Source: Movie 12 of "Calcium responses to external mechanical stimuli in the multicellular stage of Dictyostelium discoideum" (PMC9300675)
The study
The authors use fluorescent calcium sensors to film cytosolic calcium in the social amoeba Dictyostelium as starved cells gather and form a migrating multicellular body (slug), and test whether and how slugs respond to mechanical stimuli.

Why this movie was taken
It is the wild-type test with a plastic rod. The cells express the calcium sensor GCaMP6s (green, brighter when cytosolic calcium rises; tissue thickness can also affect brightness). A slug grown on agar was cut out with its agar and turned over onto a glass dish, so that it lay between glass and agar, in liquid paraffin. A 5 mm diameter rod then pressed the agar from above, without crushing, to stimulate the whole slug evenly. Single panel, epifluorescence, one image every 5 s. The printed clock, apparently min:s, runs from -02:00 to 03:00; 00:00 is presumably the press, though this is not stated. Scale bar 50 µm.

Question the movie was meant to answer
Does calcium in the slug change when it is pressed, and if so when, where and for how long?

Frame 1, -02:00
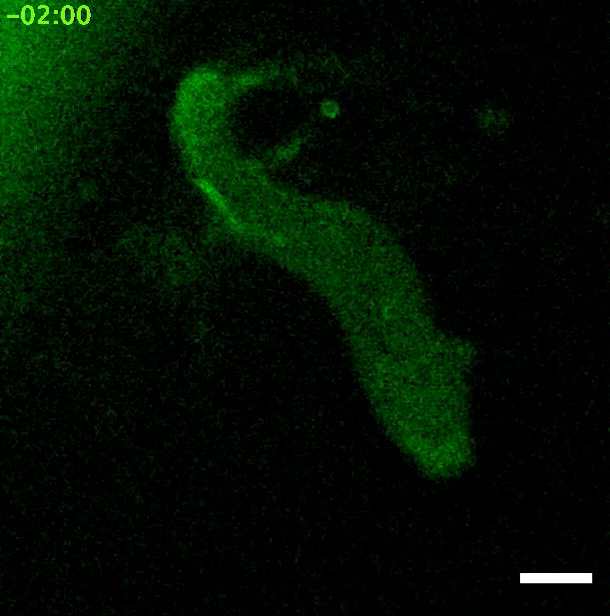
The slug is a migrating body of many starved amoebae, held together by adhesion and wrapped in a secreted slime sheath. In slugs generally, prestalk cells fill the front and the tip organises movement, while mostly prespore cells make up the rest. The cells coordinate by relaying cAMP, and cytosolic calcium can rise along with that signalling. Each cell normally keeps cytosolic calcium low by pumping it out or into stores, so opening channels in the plasma membrane or stores can raise it within seconds. GCaMP6s brightens when it binds that calcium. The press will test whether squeezing the tissue triggers such a rise, and whether all cells respond together or a signal spreads from one region.

Two minutes before the presumed press, the slug appears to be at rest: GCaMP6s is dim along a curved body roughly 350 µm long and fairly even through its middle. Both ends are clearly brighter, the curled one nearly twice as bright as the middle, which could mean higher resting calcium but equally thicker tissue or more sensor. The bright streak along one flank is probably a fold or a few brighter cells. Neither end can be called the front from this one frame, and a still image cannot exclude slow spontaneous calcium waves.

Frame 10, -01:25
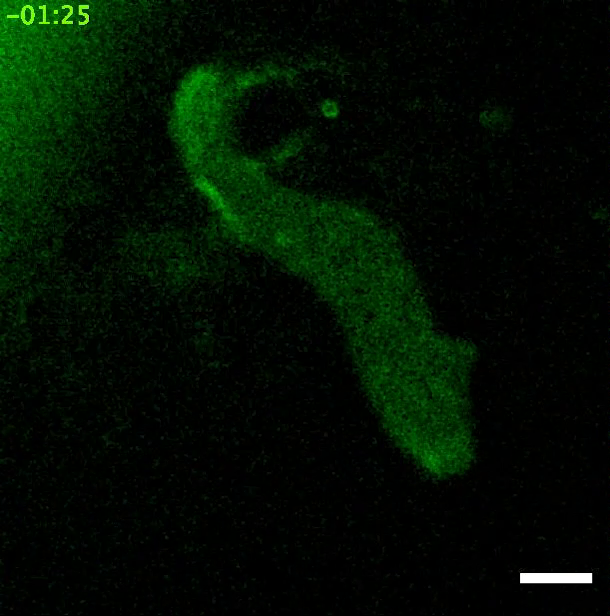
The slug's cells hold cytosolic calcium near its resting level: over these 35 s GCaMP6s stays dim along the whole body, with no flash or travelling band beyond flicker between frames. Pumping presumably balances the slow leak of calcium into the cytosol, which leaves the sensor room to report a rise when the press comes.

The brighter ends and the flank streak keep their places, so they are not a passing wave. Thicker tissue, a fold or cells with steadily more sensor or calcium remain possible. Neither end advances noticeably, so the slug is nearly stationary, perhaps because it is held between glass and agar, although slow migration would also be hard to see in so short a time. The front still cannot be identified. Signalling waves in slugs can be minutes apart in other work, so this quiet stretch does not exclude spontaneous activity.

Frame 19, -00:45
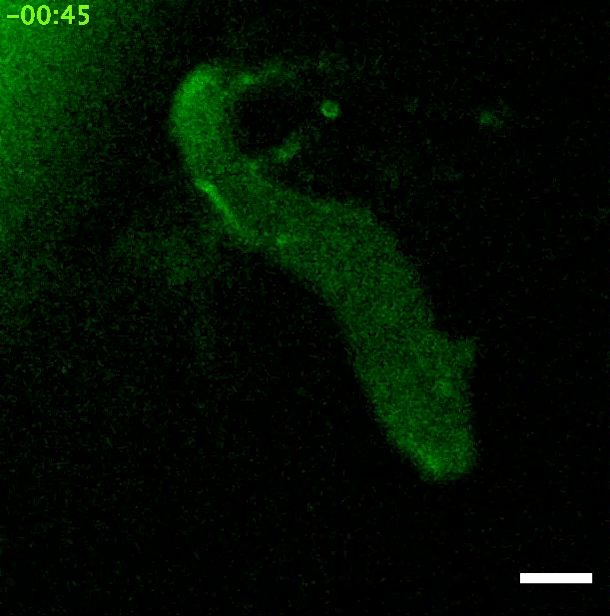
The slug's cells are still at rest: GCaMP6s stays dim along the whole body through these 40 s, with no flash or band travelling from one end to the other beyond frame-to-frame flicker. Channel opening is evidently not outpacing calcium removal in enough cells to raise the tissue signal, although brief or weak rises in single cells could be lost in the noise.

The flank streak has now kept its place and brightness for 75 s. That makes a single calcium transient, which typically fades within tens of seconds, a less likely cause than a fold or cells with steadily high signal. The body outline barely shifts; freely migrating slugs often cover several micrometres or more in this time, so this one is probably slowed by its confinement, and its front remains unidentified. With the press presumably 45 s away, this steady baseline should make a sudden, widespread rise easy to recognise.

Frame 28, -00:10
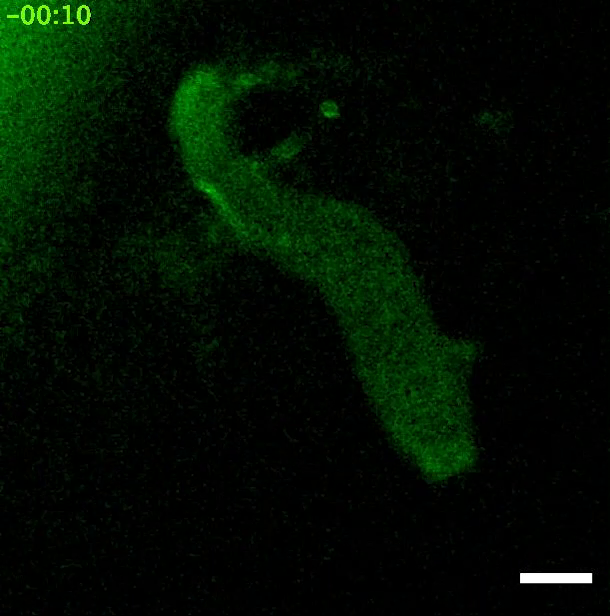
The slug's cells show no calcium rise up to ten seconds before the presumed press: GCaMP6s remains dim along the whole body, with no flash or travelling band. Over the last 30 s it even sinks by about 5–10 %, but the empty field dims too, so a small loss of illumination or background is a likelier reason than falling calcium. The handling that preceded the recording, cutting out and inversion, has therefore left no obvious calcium response. Steady confinement between glass and agar also does not keep provoking one. If the cells respond to pressing, they would probably be reacting to a change in force rather than to contact itself, though a constant, slightly raised baseline cannot be excluded without calibration.

The flank streak and the brighter curled end persist in place. The end away from the curl has crept outward by about 3–4 µm since the start, mostly in these last 35 s, while the curled end has stayed put. That weakly hints that this end leads, but it is far slower than free migration and could be a passive change of shape, so the front remains unidentified. Spontaneous waves with intervals longer than two minutes could still have been missed.

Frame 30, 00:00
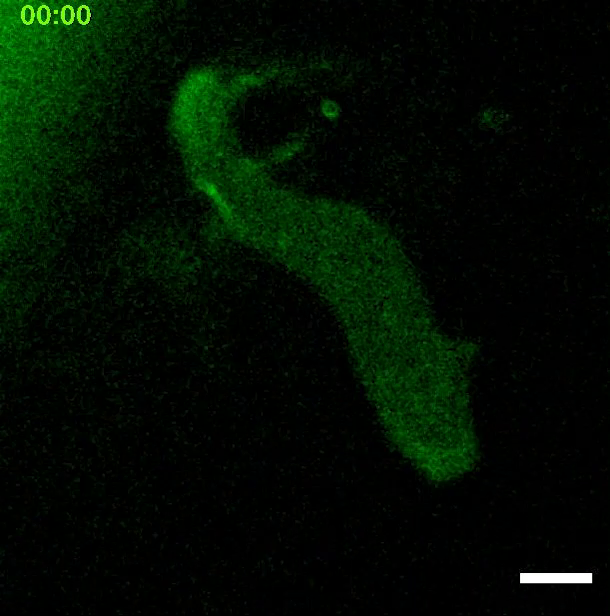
The slug's cells still hold resting calcium at clock zero: GCaMP6s stays as dim along the body as it was ten seconds earlier, with no flash at either end and no band moving between them. The body has not widened, shifted or flattened visibly, so nothing shows that force has reached the tissue yet. Either the rod is only now arriving, or the press fell so close to this image that calcium has had no time to build up. Channel opening can raise cytosolic calcium within a second or so, but with images 5 s apart this one cannot separate a delayed response from a press not yet delivered.

This completes two minutes without a tissue-wide rise, a useful baseline. The flank streak appears slightly shorter, but the change is too small to count as a calcium signal, and it could come from slight movement or focus.

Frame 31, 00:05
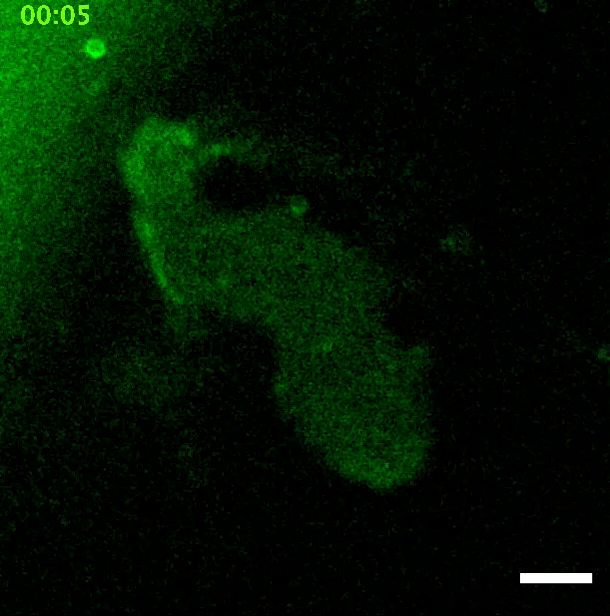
The press has now reached the slug: within five seconds the half away from the curl broadens by about a third, from roughly 65 to 90 µm, the body shortens slightly and its outline covers about a quarter more area, and the whole slug shifts by some 40 to 55 µm. Crawling cannot produce this so fast, and nearby loose cells or particles shift too, by 70 to 90 µm, so the agar is probably squeezing and shearing the tissue passively. The amoebae stay together as one body, with no visible rupture.

Their calcium has not visibly followed: GCaMP6s remains dim, even about 15 % dimmer in the broadened part, where a flattened slug puts fewer cells in the light path. That thinning could mask a small rise. The force may also have arrived only moments before this image, so a delay of seconds remains possible, whether channels open slowly or a messenger intervenes.

The flank streak lengthens along the deformed edge, which favours a fold, although locally raised calcium is not excluded.

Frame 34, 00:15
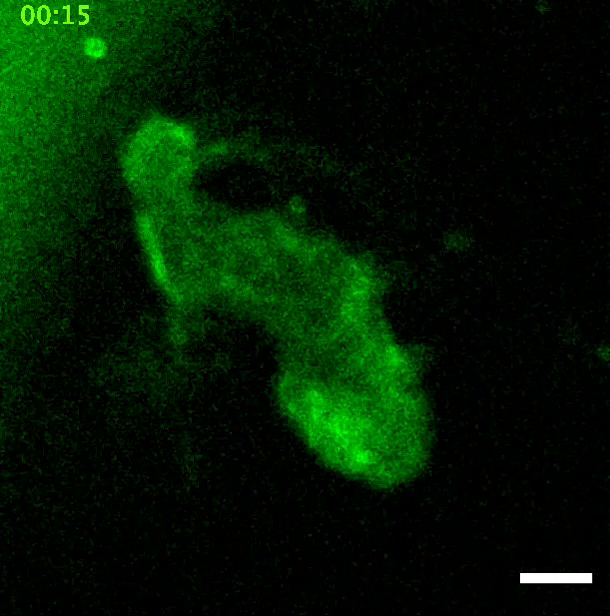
The slug's cells now respond to the press with a rise in cytosolic calcium. Five seconds after the deformation appeared, GCaMP6s is only slightly brighter, at a patch on the outer flank, in the end away from the curl and along the flank streak, which gains about a third. Over the next five seconds it climbs steeply in that end and along the outer flank, and more modestly in the middle and curled end. The body outline hardly changes and loose particles do not brighten, so thickening or stronger illumination is unlikely to explain this, though some regained thickness could add to it.

The lag of seconds probably reflects channels letting calcium in, perhaps amplified by store release. In single Dictyostelium cells, other work ties mechanical responses mainly to external calcium; the plasma-membrane channel PKD2 matters most for responses to flow, and loss of the IP3-receptor-like protein IplA has little effect when external calcium is plentiful (PMC3919814). Whether slug cells use the same route is not shown here. Widely separated regions start within the same few seconds, so no single wave front is evident, but 5 s sampling could miss fast spread. The unevenness may reflect local strain or cell type.

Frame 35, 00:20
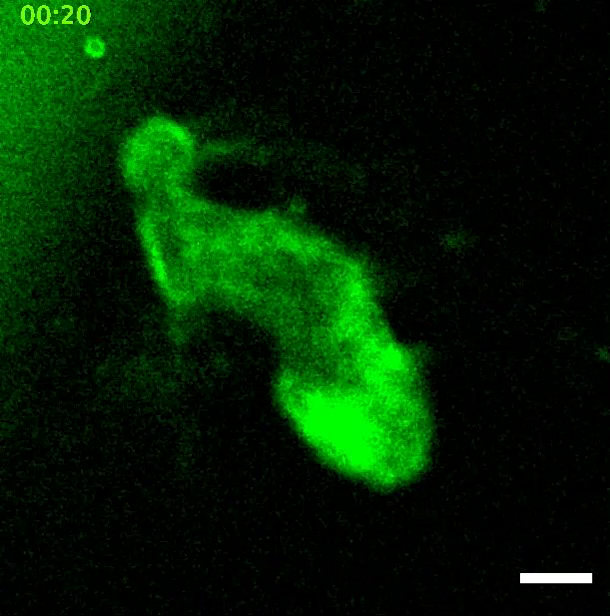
The slug's cells are still gaining cytosolic calcium, 15 s after the deformation appeared, and the end away from the curl is furthest ahead. There, the few bright spots on the inner side have merged into a patch about 60 µm long where GCaMP6s saturates the display, so its true height and rate of rise are unknown. The outer flank nearly doubles in five seconds, and the middle and curled end rise more modestly but faster than before. The body outline hardly changes and the loose round particle does not brighten, so thickening or illumination cannot account for this.

Calcium entry is evidently outpacing removal although the tissue is no longer visibly deforming. Sustained strain may be holding channels open, or calcium and released messengers may be amplifying an initial entry; the frames cannot separate these. Regions that led at 00:15 mostly intensify in place, with the patch filling in locally, so no wave is seen crossing the slug. The dimmer inner middle suggests unequal strain or sensitivity, or thinner tissue. The flank streak also brightens strongly, to about twice its level just after the press, so whatever makes it stand out, cells there probably share the response.

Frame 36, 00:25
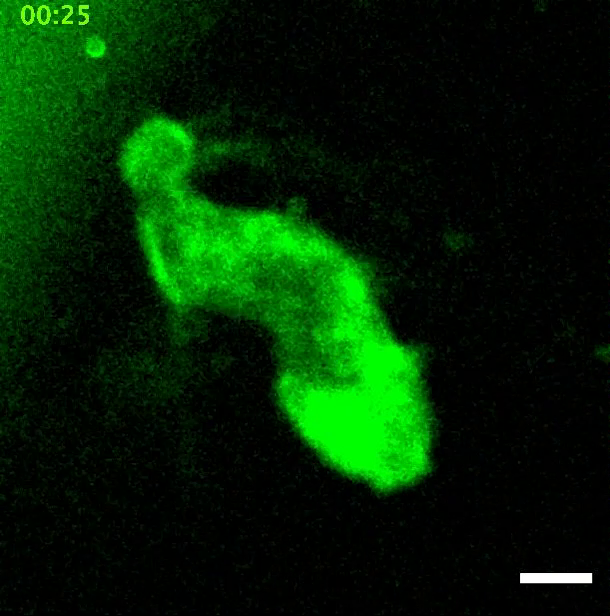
The slug's cells are still gaining cytosolic calcium 20 s after the deformation appeared, so channel opening continues to outpace removal and the response has not visibly peaked. GCaMP6s now saturates most of the end away from the curl, where the inner patch has grown to join the bright outer flank. Further along that flank, weaker spots intensify in place, and the curled end rises modestly. The outline is stable, so this is not renewed squeezing.

The patch edges advance roughly 10–20 µm, about one or two cell widths. That could be local relay between neighbours, or cells already rising that have only now reached the display limit; saturation hides which. The border with the dimmer inner middle barely moves, which argues against a messenger spreading equally in all directions and fits regional differences in strain, cell type or thickness. The whole slug responds, but unequally, and no wave is seen crossing it. The flank streak brightens a little further and approaches the display limit, so its cells seem to take part rather than stay silent, although a fold could add to their signal.

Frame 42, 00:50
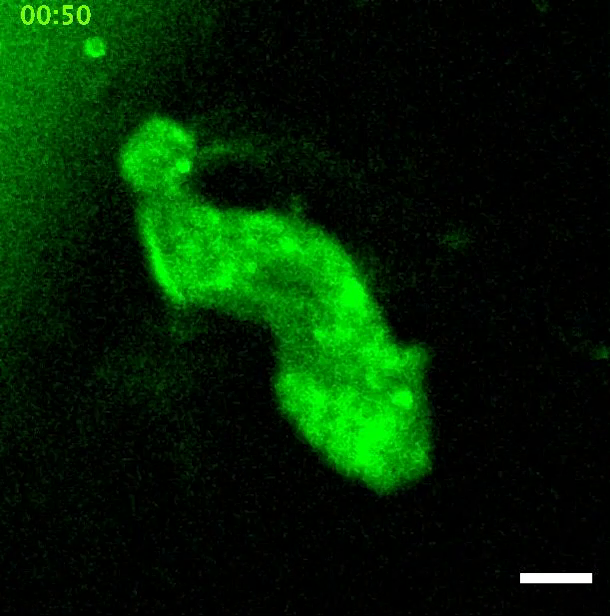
The slug's cells reach their calcium peak and begin to recover. GCaMP6s is broadest and brightest at about 00:30–00:35, 25–30 s after the deformation appeared, though saturation hides the exact maximum. From 00:40, and faster by 00:50, the saturated end away from the curl breaks into a mosaic of brighter and dimmer cells. The outer flank fades too, while the curled half changes little, so the strongest responders show the largest fall.

The outline stays deformed as the signal drops, so steady strain alone does not keep calcium high, weakening the idea of channels simply held open. Probably the channels adapt or inactivate, or stores run down, while pumps in the plasma membrane and calcium-storing compartments clear the cytosol.

Some spots, about 10–15 µm across, stand out at the curled end and in the fading end. They may be single cells or small groups that respond late or recover slowly. They ignite no visible spread to neighbours, so no relay is evident.

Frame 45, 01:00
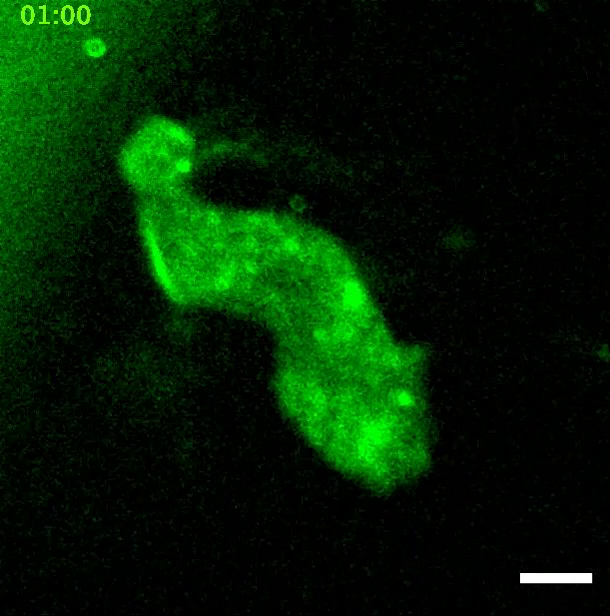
The slug's cells keep clearing calcium, and by 55 s after the deformation appeared the recovery is tissue-wide. GCaMP6s falls steadily in the end away from the curl, where the saturated area shrinks to a small core, and the middle now dims modestly too; about two thirds of the slug's peak rise remains. The curled end has lost least. The unchanged outline and the steady loose particle argue against thinning, bleaching or weaker illumination.

The signal sinks in place, with no edge sweeping along the body, so each cell is probably restoring its own balance through pumps as entry or store release subsides. Decay is slower than the steep 10–15 s rise, although slow calcium release from the sensor may contribute a little.

A few spots, on the outer flank and in both ends, stay bright. They may be cells with prolonged entry, weaker clearance, damage or more sensor. The flank streak also stays near the display limit while the tissue beside it dims. A fold of otherwise ordinary cells should fade along with its neighbours, so the streak may hold slowly clearing cells, or its focus or folding may have changed.

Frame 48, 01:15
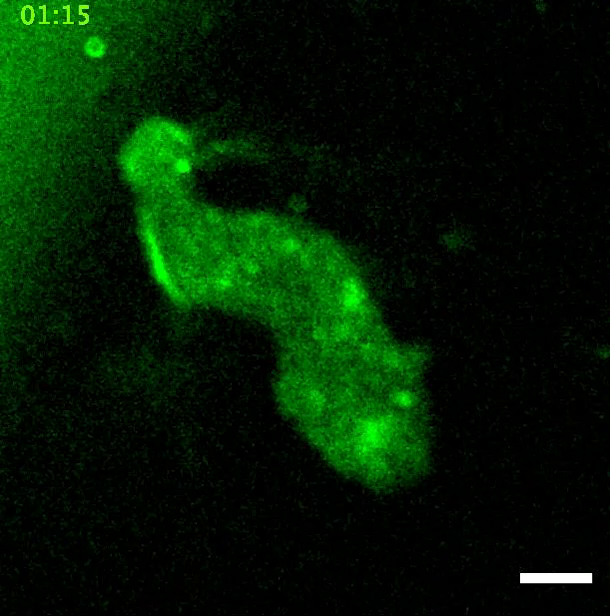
The slug's cells are still returning calcium towards rest, 70 s after the deformation appeared; a little under half of the peak rise remains. GCaMP6s falls gradually along the whole body, and the end away from the curl, which responded most, is now almost as dim as the middle apart from its core. Removal evidently outpaces any remaining entry or release everywhere, and cells that gained most are converging with their neighbours, as expected if each clears its own load. The body keeps its pressed outline without a second rise, further support for adaptation under continued strain.

The core and the outer-flank spot shrink and dim in place without lighting neighbours. At least part of their signal is therefore calcium that clears late, not simply more sensor or irreversible damage. The small spot at the curled end's inner edge and the flank streak barely fade, but both are near the display limit, which could hide a decline; prolonged calcium entry, damage or high sensor content remains possible there.

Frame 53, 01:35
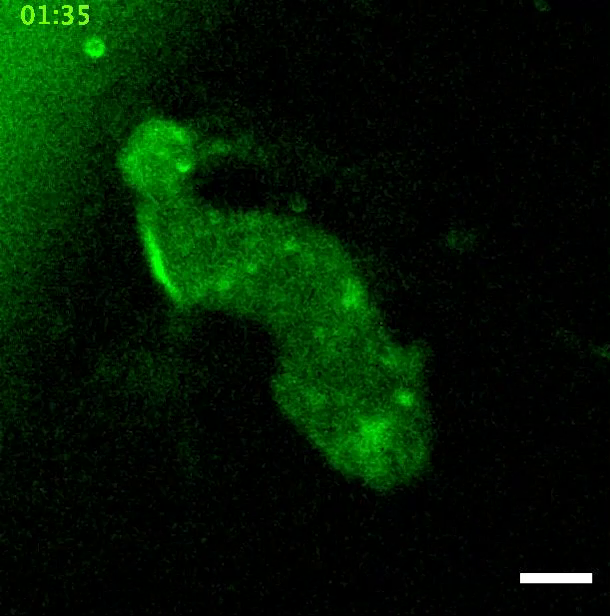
The slug's cells are still clearing calcium 90 s after the deformation appeared, and the fall continues along the whole body. Between 01:15 and 01:35 the rise that remains drops from a little under half of its peak to a little over a quarter. It has been halving about every 30 s since 01:00, so the loss per second shrinks while the proportion stays similar. That is expected if pumps clear calcium at a rate that follows its excess over rest. The end away from the curl and the outer flank are closest to recovery, while the curled end keeps about half of its own smaller rise. The strongest responders are thus recovering first, perhaps through faster clearance or earlier channel closure.

The core and the outer-flank spot keep fading in place, and the small spot at the curled end's inner edge now dims and shrinks too. That weakens the earlier suggestion of lasting damage or high sensor content there, though a slight focus change could contribute. The flank streak is the slowest to change and still stands out. No second rise or wave appears under the continued strain.

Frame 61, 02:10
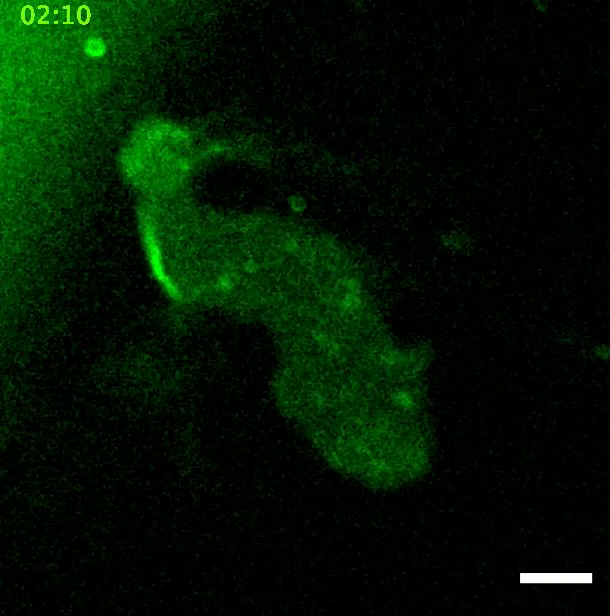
The slug's cells have cleared most of their calcium load 125 s after the deformation appeared: GCaMP6s drifts down everywhere, and only about a tenth of the peak rise remains over the whole body. The core of the end away from the curl, the last remnant of the strongest response, blends into its surroundings by about 02:05. The rise took under half a minute but the clearance about a minute and a half, as expected if a brief burst of entry or release is followed by slower pumping. The curled end lags, with about a quarter of its own rise left, so it is bright partly because of its resting pattern and partly because it clears late.

The outer-flank spot breaks into faint points, and the compact spot near the outer edge also dims, so its cells probably cleared calcium late rather than only carrying more sensor. The flank streak has at last begun to fade, but slowly. A slight focus shift could soften small spots but hardly explains the steady tissue-wide fall.

The body stays flattened without a second rise, so the response is transient although the deformation persists. The image at 00:05, already flattened but before the rise, gives a fair reference, and most of the body is now close to it.

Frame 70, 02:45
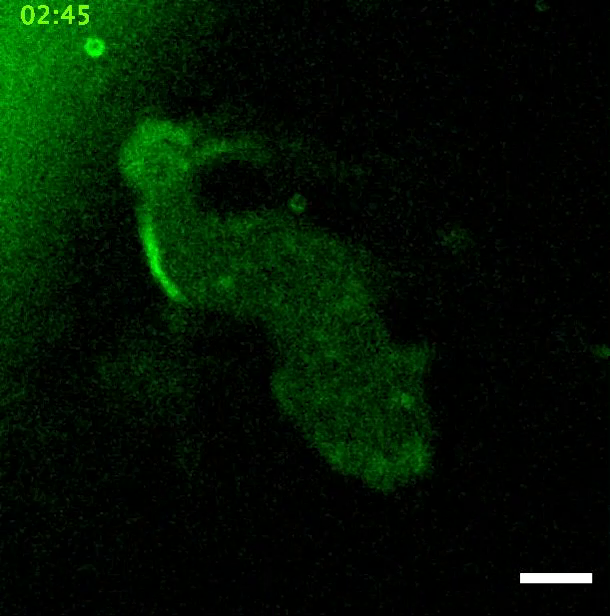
The slug's cells finish most of their calcium recovery 160 s after the deformation appeared. GCaMP6s still falls over these 35 s by more than the flicker between images, by about 15 % at the curled end and 20–25 % in the rest of the curled half and in the end away from the curl. What remains of the peak rise drops from about a tenth to about a twentieth. The end away from the curl and the outer flank are back at the level they had at 00:05, when the tissue was already flattened but calcium had not yet risen; the curled end is the last to arrive. Removal and the resting leak are therefore close to balance again across most of the tissue.

The scattered spots on the outer flank and in the middle blend further into their neighbours. The compact spot near the outer edge, another beside the lower end of the flank streak and the streak itself remain visible but are fading, so these cells are probably still clearing calcium.

The body keeps its pressed outline, yet no second rise or wave appears. The cells therefore seem to respond to the onset of force and then adapt, rather than report continuing compression. Whether they have become refractory or would answer another press is untested here.

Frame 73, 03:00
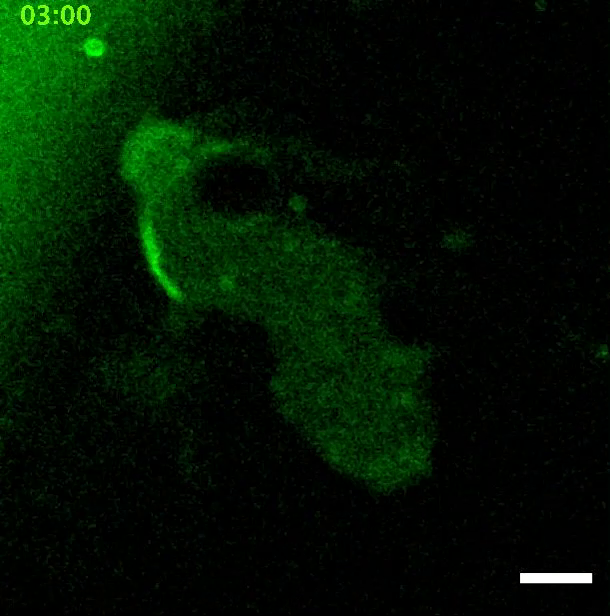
The slug's cells hold their calcium near the resting level: GCaMP6s falls by only a few per cent over these 15 s, close to the flicker between images in any one region. Most of the body is now within about a tenth of its brightness at 00:05, flattened but before the rise, so the tissue has essentially recovered and pumping and leak are probably near balance. The compact spot near the outer edge blends further into its neighbours, and the spot beside the flank streak persists but fades. The streak is the exception, still nearly twice as bright as at 00:05, which could mean slow clearance in a few cells or a fold that has changed.

Pressing was therefore followed by one tissue-wide but uneven calcium transient. It began within about 5 s of visible deformation, was strongest away from the curl, peaked 25–30 s after deformation, slightly later in the curled half, and largely cleared within two minutes, from the strongest responders first to the curled end last, with no wave resolved. This timing fits a response to the onset of force, followed by adaptation. The calcium source, the front and any effect on migration remain undetermined here.

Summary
The slug is a cohesive body of amoebae whose cells keep cytosolic calcium low by pumping it out or into stores. From -02:00 to 00:00, GCaMP6s stays dim with no wave, apart from a 5–10 % sag shared with the background, so the cells are at rest. By 00:05 the tissue has been broadened and displaced, but calcium has not visibly risen. It climbs slightly at 00:10, on the outer flank, along the flank streak and in the end away from the curl, and steeply by 00:15, then saturates the display across much of that end by 00:25. Calcium entry or store release evidently outpaces removal across most of the slug, though unequally. The signal peaks around 00:30–00:35, at about 00:40 in parts of the curled half, then falls in place, halving about every 25–30 s. The strongly responding end recovers first and the curled end last, with scattered cells clearing late. By about 02:10 roughly a tenth of the rise is left, and by 02:45–03:00 most of the body is within about a tenth of its flattened, pre-response level at 00:05 while it remains deformed. Pumps and reduced entry or release probably drive this recovery, but the calcium source and molecules involved are not shown.

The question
Yes: calcium rises transiently in the pressed slug. The movie answers this clearly for occurrence and approximate timing, and partly for location. The 00:00 and 00:05 frames show no rise, 00:10–00:15 its onset, 00:25–00:35 growth to the peak, and 00:40–02:45 recovery; 03:00 shows a low signal again. The whole body responds, most strongly at the end away from the curl and along the outer flank. Saturation, possible thickness changes and 5 s sampling limit comparison of amplitudes and detection of fast waves. One slug, without a mock-press control here, supports but cannot prove mechanical causation; a companion movie (13), in which a micropipette touches a slug's tip and the tip lights up while the rest stays dim, strengthens it. A slow outward creep of about 4 µm before the press weakly hints that the end away from the curl leads, but the front remains unidentified.

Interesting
First, calcium recovers while the tissue stays deformed. Cells may sense the onset of force and then adapt; recovery is clear, but adaptation is only moderately certain because the retained shape does not prove that stress persisted. Measured force steps, holds and repeated presses would test it. A companion movie (15) with EGTA in the agar still shows a rise, peaking later, at about 01:00. That leaves store release or residual external calcium possible; fuller calcium removal and *iplA*-null slugs would separate them.

Second, one end responds far more than the neighbouring inner middle, and recovers sooner than the curled end. The difference is clear, its cause is not: strain, cell type and tissue thickness could all contribute. A calcium-insensitive reference protein, prestalk and prespore markers, and strain mapping with confocal imaging could separate them.

Third, scattered spots about 10 µm across stay bright after their neighbours fade, for instance at 01:15, then mostly dim. The flank streak also brightens with the response, yet at 03:00 is still nearly twice as bright as at 00:05. These may be cells or small groups with prolonged entry or slow clearance; confidence is low to moderate because focus or folding may change. Faster three-dimensional imaging with a membrane marker and a damage dye would help.

